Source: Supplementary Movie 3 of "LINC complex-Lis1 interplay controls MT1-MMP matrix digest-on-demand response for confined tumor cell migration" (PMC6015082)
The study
The authors film human cancer cells moving through 3D type I collagen gels of different pore size. They change lamin A (LMNA) levels, known to affect nuclear stiffness, or nucleus-cytoskeleton linkage, and examine the matrix-degrading protease MT1-MMP and its intracellular storage endosomes.

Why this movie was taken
It is the lamin A overexpression condition in a permissive gel. MDA-MB-231 breast cancer cells express GFP-LMNA (green, marks the nucleus) and MT1-MMP-mCherry (red, marks MT1-MMP-containing endosomes). Fluorescent collagen I is blue; the gel was polymerized at 20°C to give larger pores than at 37°C. Medium contained HGF. Single merged panel, spinning-disk confocal; z-stacks were acquired, but how they are displayed here is not stated. One image every 5 min; printed clock in h:min, 00:00 to 09:04. Scale bar 10 µm.

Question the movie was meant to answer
In cells overexpressing lamin A in a large-pore gel, how are MT1-MMP endosomes distributed around the nucleus relative to its direction of movement?

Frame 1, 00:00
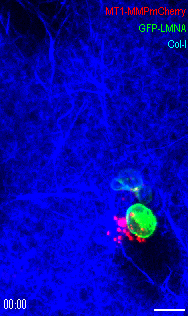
An MDA-MB-231 breast cancer cell sits in a fibrous collagen I network. To move through it, the cell must pull its nucleus, its largest and stiffest organelle, through gaps between fibres. Lamin A forms a meshwork under the nuclear envelope that resists deformation, so extra GFP-LMNA probably makes this nucleus harder to squeeze. From other work, MT1-MMP is a membrane-anchored collagenase, stored in late endosomes that microtubule motors carry through the cytoplasm and that can deliver the enzyme to the surface where fibres obstruct the cell. The experiment asks whether a lamin A-rich nucleus in a large-pore gel still has these endosomes gathered ahead of it as it advances.

At the start the nucleus is a smooth oval about 10 µm across, with a strong lamina rim and no constriction, so nothing is visibly squeezing it. The MT1-MMP endosomes are already polarized, clustered against one flank and nearby pole, with a few farther out. Whether that side is front or rear cannot be judged until the nucleus moves. A collagen-poor space borders the nucleus; it could be a natural pore, a cleared path or room taken up by the cell body. The faint, folded lamin-positive structures alongside may be another, weakly expressing nucleus or nuclear remnants.

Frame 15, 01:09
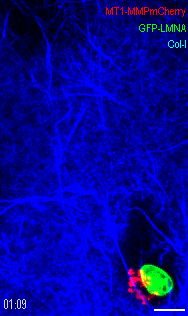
The cell now carries its nucleus into the collagen-poor space, about 20 µm and nearly all of it before 01:00, which gives the endosomes a direction to be judged against. MT1-MMP endosomes shift from the flank to the advancing face by about 00:24 and stay packed there through 01:00. As the nucleus stalls at the far end of the space, they slide round to one flank by 01:09, so the polarity is anterior during movement but not fixed. Microtubule motors probably reposition them as the nucleus turns.

The main nuclear body stays rounded to oval, without an hourglass constriction, as expected for a lamin-rich nucleus with room to pass. A small lamin-positive lobe nevertheless appears by 00:24, points forward and is no longer distinct at 01:09; it could be a bleb, a folded lobe or a micronucleus.

Because the space already lay ahead, this passage does not require new proteolysis. Fibres along its edge shift, but pushing, pulling or a focus change could explain that. A weakly labelled nucleus, probably the faint lobed one seen at the start, travels past between 00:14 and 00:29 with a few MT1-MMP puncta nearby, so stray puncta on that side may belong to this neighbour.

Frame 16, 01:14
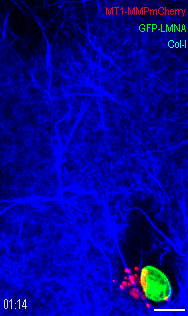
The nucleus pauses at the far end of the space it has just crossed and turns, while its MT1-MMP endosomes spread outward. Its long axis swings slightly toward the length of the collagen-poor space, but its centre shifts only about 1 µm, so this is reorientation rather than progress. It stays a smooth oval without constriction, so nothing here suggests a tight pore is holding it.

The endosomes loosen from the compact group against the flank into separate puncta, the outermost about 9 µm from the envelope compared with roughly 4 µm before. Kinesin-driven transport along microtubules could easily cover that distance in five minutes. Little endosome signal is left at the former front, so the asymmetry persists but is now lateral rather than anterior. The unlabelled cytoplasm probably extends on that side, perhaps as a protrusion.

Several puncta overlap the thick collagen fibre beside the nucleus, but the collagen picture is renewed only every 20 min and dates from 01:00. Whether endosomes now lie across the fibre, or whether it is still intact, cannot be judged from this pair of times.

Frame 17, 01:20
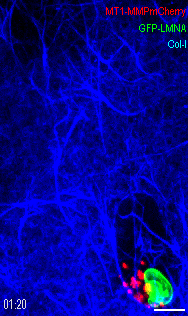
The nucleus still makes no headway, drifting about 1 to 1.5 µm, while its MT1-MMP endosomes regroup between it and the neighbouring collagen bundle. They gather into larger clumps against the nuclear flank, and two puncta now sit inside the space the nucleus has just crossed, toward the side it came from. Endosomes are thus leaving the old front and beginning to face the opposite way. The lamin-rich nucleus now looks slightly indented where they abut it, with a clearer rim and internal folds. Pressure from the crowded perinuclear region, perhaps around the centrosome, could cause this, but so could a different optical section.

This is the first new collagen picture since 01:00, so its changes built up over 20 min rather than five. The bundle has bowed about 3 µm outward and now runs outside most of the endosomes; the cell may be pushing it aside, although a field-wide shift of about 1 µm contributes. Thin fibres also cross the space the nucleus has already passed through; they may lie above or below its path or have sprung back. No cleavage can be identified.

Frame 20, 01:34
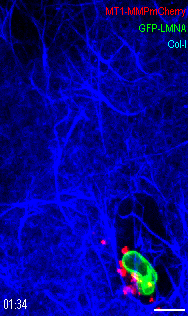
The cell reverses: the nucleus backs about 7 to 8 µm in 14 minutes along the space it had crossed, now closer to the collagen bundle, and MT1-MMP endosomes reach its new front as the move begins. They cap the new leading pole at 01:24, when the nucleus has barely started, and at 01:29; by 01:34 one clump remains at the tip, while most line the flank facing the bundle and a few trail. The two puncta seen on this side at 01:20 fit an endosome shift that slightly precedes the turn. The anterior bias is nevertheless partial, with a large lateral component.

The lamin-rich nucleus lengthens, with a broad front lobe, a narrower rear and a persistent notch on the endosome side. Endosome crowding or nuclear folding could shape it. A thin fibre appears to cross near the notch, but the collagen picture dates from 01:20, before the nucleus moved here, so neither contact nor cleavage can be judged.

Endosome signal also reappears beyond the bundle, progressively farther out and about 8 µm from the nucleus by 01:34. This revives the possibility of a protrusion on that side, though it could be different puncta in successive frames.

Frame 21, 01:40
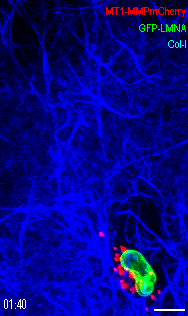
The nucleus nearly stalls again, moving less than 1 µm after its turn. The new collagen picture, the first since 01:20, shows what the matrix did over the whole backward move: the bundle on the endosome side lies about 2 to 3 µm farther out, and the thin fibres in the space are more bowed. The field itself drifted about 1 µm, mostly along the bundle, so the outward bowing is probably local pushing or pulling by the cell, although a focus change could contribute. It need not have happened during the stall. The bundle stays continuous, with no sign of cleavage.

MT1-MMP endosomes lie in the widened gap, their clumps resolving into separate puncta along the flank. One group still caps the leading corner and a few remain behind, so the distribution is now mainly lateral. The lamin-rich nucleus is more clearly kidney-shaped, with endosomes nestled in its concavity. That the indentation persists although the bundle has moved away argues against direct squeezing by it; perinuclear crowding or cytoskeletal force is more likely.

The distant punctum, if it is the same one, is now about 10 µm from the nucleus, along the bundle's outer edge, consistent with transport into an unlabelled protrusion.

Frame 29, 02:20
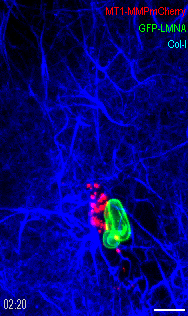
After about 15 minutes almost stationary, the cell pulls its nucleus onward along the collagen bundle, completing its turn back. The nucleus advances about 18 µm in all, mostly between 02:00 and 02:14, and ends beside where it lay at the start, about 8 µm to one side; it then slows. MT1-MMP puncta lie ahead along the bundle by 01:54, before this surge, and the nucleus then follows that route. This strengthens the idea of a leading protrusion on that side, with actomyosin probably pulling the nucleus after it.

During the surge itself the endosomes are less clearly frontal: at 02:04 and 02:09 a group caps the front, but most line the bundle-side flank. By 02:20 they form a column along that flank that reaches about 5 µm beyond the leading tip, while a few puncta trail behind, probably in the cell's tail. The distribution is therefore anterolateral.

The lamin-rich nucleus elongates and keeps a folded, rounded rear lobe, which could reflect drag or contact with fibres, though no fibre clearly cinches it. Beside the nucleus, the bundle is displaced outward and less distinct, and bent fibres lie in its wake. That could be pushing, proteolysis or fibres leaving the imaged depth, so cleavage remains unproven.

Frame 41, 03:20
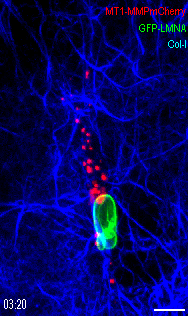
The cell is probably extending a long leading protrusion before bringing its nucleus along. The nucleus slips back about 5 µm by 02:49, then recovers, mostly after 03:09, so net headway is almost nil. Meanwhile MT1-MMP puncta spread from about 5 to nearly 40 µm ahead, in a file reaching past the dense collagen knot by 03:20. Kinesin-driven transport along microtubules within an unlabelled extension would explain this better than nuclear movement.

The nucleus rotates into line with that file, turning the flank cluster into a cap at its front; only a few puncta stay beside or behind it. Polarity thus becomes strongly anterior.

Alignment and slight lengthening suggest forward pulling, while the backward slip may be recoil or lost adhesion. Lobes persist at the rear, where collagen signal overlaps the lamina, so a fibre may be catching it.

Fibres just ahead of the nucleus draw together into a tight star by 03:00 and have loosened again by 03:20. Rising and then released traction would fit, since cleaved fibres would be expected to stay apart less reversibly than this. The distant knot becomes ragged as puncta arrive; traction, proteolysis or a depth shift could each contribute there.

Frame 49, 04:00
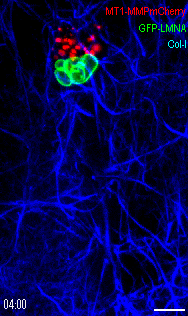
The cell now carries its nucleus up the endosome-marked route, about 50 µm in 40 minutes, supporting a leading protrusion established beforehand. Roughly half is covered between 03:24 and 03:34, as the distant tail puncta disappear; tail release with actomyosin pulling probably drives this surge. The nucleus then slows through the collagen knot, slips back slightly at 03:49 and nearly stalls by 04:00.

MT1-MMP endosomes lead throughout. Some line the flank or trail at 03:34 to 03:44, but by 04:00 essentially all form a broad cap within about 10 µm of the front, in two groups.

The nucleus tapers while crossing the knot, then becomes strongly multilobed. High lamin A therefore does not prevent folding here. In the collagen picture taken at 04:00, curved strands overlap its lobes, so it may be straddling them. In other cells, nuclei pass single collagen fibres by forming deep local invaginations, and lamin A/C helps them do so without becoming entangled (PMC9376816).

The knot spreads into separated strands by 03:40 and 04:00, as endosomes and nucleus pass. Its thickest fibre stays continuous, so mechanical spreading explains this at least as well as proteolysis; a depth change could contribute.

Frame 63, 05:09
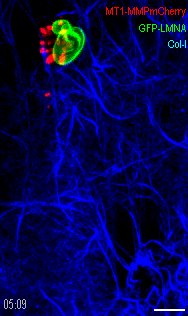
The cell pulls its nucleus free of the collagen strands, then loses its forward polarity. The nucleus advances about 11 µm by 04:09 and reaches its farthest point near 04:20, partly outside the field, then drifts back about 7 µm. MT1-MMP endosomes stop leading: the nucleus catches up with the cap, and the puncta come to overlie its rear half, presumably above, below or in folds of the envelope. From 04:54 single puncta appear behind it, and by 05:09 most endosomes line one flank, with two puncta about 10 to 13 µm behind, along a fibre. Given the earlier sequence, the cell may be extending a protrusion backward before reversing, though these could be tail endosomes.

The lamin-rich nucleus largely merges its lobes into one rounded body with a small lobe and internal creases. Unfolding as collagen contact is lost suggests that the strands helped deform it. Those strands draw together again by 04:20, around a thick fibre that is still continuous, which fits elastic spreading better than clean cleavage.

Far behind, fibres clump and form a ragged ring by 05:00. Another faint lamin-positive nucleus pokes in there between 04:49 and 05:04 and withdraws; that cell is probably pulling or degrading the matrix.

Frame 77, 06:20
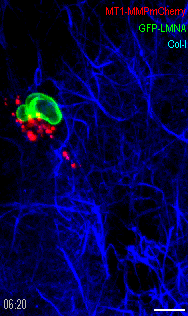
The cell reverses again, pulling its nucleus back beside, not along, its outward path, and MT1-MMP endosomes again move first. This supports reading the two puncta behind the nucleus at 05:09 as the start of a new front. By 05:34 some puncta lie over 20 µm ahead in the new direction, while others spread sideways, perhaps into a competing protrusion. By 05:44 a file extends toward a collagen convergence next to the old knot, yet the nucleus has barely moved. It then travels about 17 µm in ten minutes before slowing to a few micrometres. Microtubule transport into a new protrusion, followed by actomyosin pulling, would explain this order.

By 06:20 most endosomes pack against the nuclear front, with two puncta 10 to 14 µm ahead and a few at the side. The lamin-rich nucleus is broadside and kidney-shaped, its concavity facing them; centrosome-linked pulling or crowding could indent it, since no fibre clearly does.

The return track runs about 9 to 13 µm to one side of the outward one, roughly a nuclear width, so the cell is probably not simply using the gap it opened before. Fibres behind the nucleus draw together into a small loop, probably through tail traction. No cleavage is evident.

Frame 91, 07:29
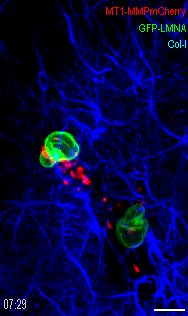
The first cell continues its reversal slowly, while a second cell shows what a constricting pore does to a lamin-rich nucleus. The first nucleus travels about 14 µm overall, stalling between 06:29 and 06:54 before creeping on. MT1-MMP endosomes stay packed at its front and send puncta ahead; the few trailing ones are gone by 07:04. This sustained anterior polarity fits transport into a new protrusion. The nucleus rounds up but keeps its side lobe, while a fibre crosses its image and may crease it.

In the second cell, MT1-MMP puncta enter view from 06:29, well before its nucleus. At 07:20 that nucleus is stretched to about 20 µm, with a thick collagen band, imaged at the same time, across its waist and its rear lobe inside a collagen ring about 5 µm wide. Twenty minutes earlier only thin strands crossed this place, so the passing cell has probably pushed them into a rim, cut some, or both. By 07:29 the nucleus has advanced about 15 µm, clear of the ring, and shortened to about 14 µm, so it has probably squeezed through and partly recovered its shape, although a folded front lobe remains.

Collagen beside the first nucleus condenses into a knot, perhaps through traction, though a depth change may contribute. Puncta between the converging cells cannot be assigned.

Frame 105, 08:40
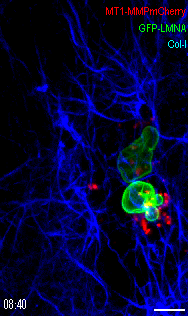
The two cells pass each other, and each then nearly stalls. The first cell advances its nucleus about 30 µm overall, roughly 16 µm of it between 07:40 and 07:54, into space the second cell has just vacated; this route may need little new proteolysis. MT1-MMP puncta extend ahead before the surge, and most cap the leading face afterwards, fitting the earlier sequence of endosome transport, then nuclear pulling. Some lie laterally, and one cluster stays behind at the side from 08:04, perhaps in a lingering protrusion.

The first nucleus develops small lamin-positive lobes facing its endosomes. The main body stays round, which argues against a pore constricting the whole nucleus. A collagen strand crosses the nuclear image into the cleft beneath the lobes at 08:20 and 08:40, so local indentation by a fibre, cytoskeletal pulling and crowding are all possible.

The second nucleus surges about 16 µm in the same 14 minutes, then tapers from 07:54 and becomes bilobed by about 08:20. It slips back about 3 to 4 µm after 08:29. The ring it left is narrower at 07:40, so elastic stretching probably helped open it. Its sparser puncta lie both ahead and over its rear, a weaker polarity, although some cannot be assigned between the abutting cells.

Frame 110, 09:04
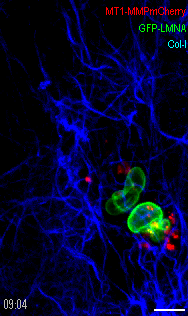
The first cell moves forward again, with MT1-MMP endosomes leading, while the second keeps losing ground and slides back. The first nucleus creeps about 7 µm. Its endosomes line the lobed front and collect in the cleft between lobes and main body, perhaps around the centrosome; one punctum appears about 15 µm ahead at 08:49. The lobes persist without an encircling fibre, though collagen strands still cross the nuclear image near the cleft, so cytoskeletal force and local fibre contact both remain possible. By 09:04 the lower lobe is less distinct.

The second nucleus retreats 10 to 13 µm and folds into a chain of lobes. Its former front lobe now trails, with an endosome cluster beside it, so polarity has not followed movement. Lost adhesion, recoil or drag from the neighbour could explain this better than a directed reversal.

The 09:00 collagen picture, the first since 08:40, shows that the opening this nucleus faced has closed into a small knot and that fibres ahead of the first cell are wavier. Since these changes had 20 min to build up and the field moved only about 0.5 µm, relaxation as the second cell retreats is plausible; a depth change cannot be excluded.

Overall, in the first cell endosomes mostly lead nuclear advance, but flexibly; this movie alone cannot show that lamin A causes that polarity.

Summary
The cell extends an unlabelled protrusion, populates it with MT1-MMP endosomes (probably by microtubule transport), then pulls its lamin A-rich nucleus after them, probably by actomyosin. By 01:00 the first cell has carried its nucleus about 20 µm into a collagen-poor space with endosomes in front. It stalls, the endosomes move to the flank and then to the opposite pole, and by 01:34 the nucleus is backing out; by 02:20 it is beside its starting point, along a collagen bundle. By 03:20 a file of endosomes reaches nearly 40 µm ahead while the nucleus makes almost no headway; the nucleus then covers about 50 µm by 04:00. Polarity is lost by 05:09. Endosomes next extend backward, and the nucleus reverses a second time by 06:20, on a track about 9 to 13 µm beside its outward one. A second cell's nucleus apparently squeezes through a collagen ring around 07:20. The cells pass each other by 08:40; by 09:04 the first creeps on while the second slips back. Collagen, imaged only every 20 min, bends, bundles and opens locally, but traction and proteolysis cannot be separated.

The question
In the first cell, MT1-MMP endosomes lie mainly ahead of the moving nucleus: at the advancing face until 01:00, as a long file at 03:20, a frontal cap at 04:00, and at the new front after reversal at 06:20. They become lateral during pauses (01:14, 01:40), are largely lateral even in the 02:04 surge, and overlie or trail the nucleus before the second reversal (05:09), so the anterior bias is strong but not constant. The second cell is less clear, with endosomes behind its retreating nucleus at 09:04.

The movie answers partly: it shows the distribution well for one cell, but without quantification or known depth display. In the companion film of cells without added lamin A in the same kind of gel, the puncta mostly trail the advancing nucleus, a contrast in the expected direction, but one cell of each cannot show that lamin A or pore size determines the pattern.

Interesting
1. Endosomes enter the new front before or as the nucleus reverses, twice in this cell (01:20 to 01:34, and 05:34 to 06:20). Endosome position may mark the coming direction, or simply follow protrusion and centrosome repositioning. The order is fairly certain for the second reversal and close to the time resolution for the first; its cause is not known. Membrane and centrosome markers, with acute kinesin or dynein inhibition, would test it.

2. The lamin-rich nucleus forms concavities and lobes facing endosomes without an obvious encircling fibre (01:40, 06:20, 08:40). Cytoskeletal pulling or perinuclear crowding could deform it locally, but at 08:20 and 08:40 a collagen strand crosses the nuclear image into the cleft; in other cells single fibres make deep, local nuclear invaginations that lamin A/C helps resolve (PMC9376816). Overexpressed lamin A could itself alter nuclear shape. Confidence is moderate. Full 3D imaging with collagen at every time point, LINC disruption, and expression-matched controls would help.

3. Collagen displaced by the cells partly springs back: the star ahead of the nucleus loosens (03:00 to 03:20), the knot's strands draw together again after the nucleus passes (04:00 to 04:20), and the second cell's ring narrows (07:20 to 07:40). This fits elastic pushing and pulling more than clean cleavage. In other work with these cells, by contrast, pores widened by MT1-MMP-bearing invadopodia stayed wide when the invadopodia collapsed (PMC6814785). Coarse clumps that remain along the return track by 09:04 could still include cleaved fibres. Confidence is low, because the imaged depth may shift. Cleaved-collagen staining, with separate MMP and myosin inhibition, would distinguish them.

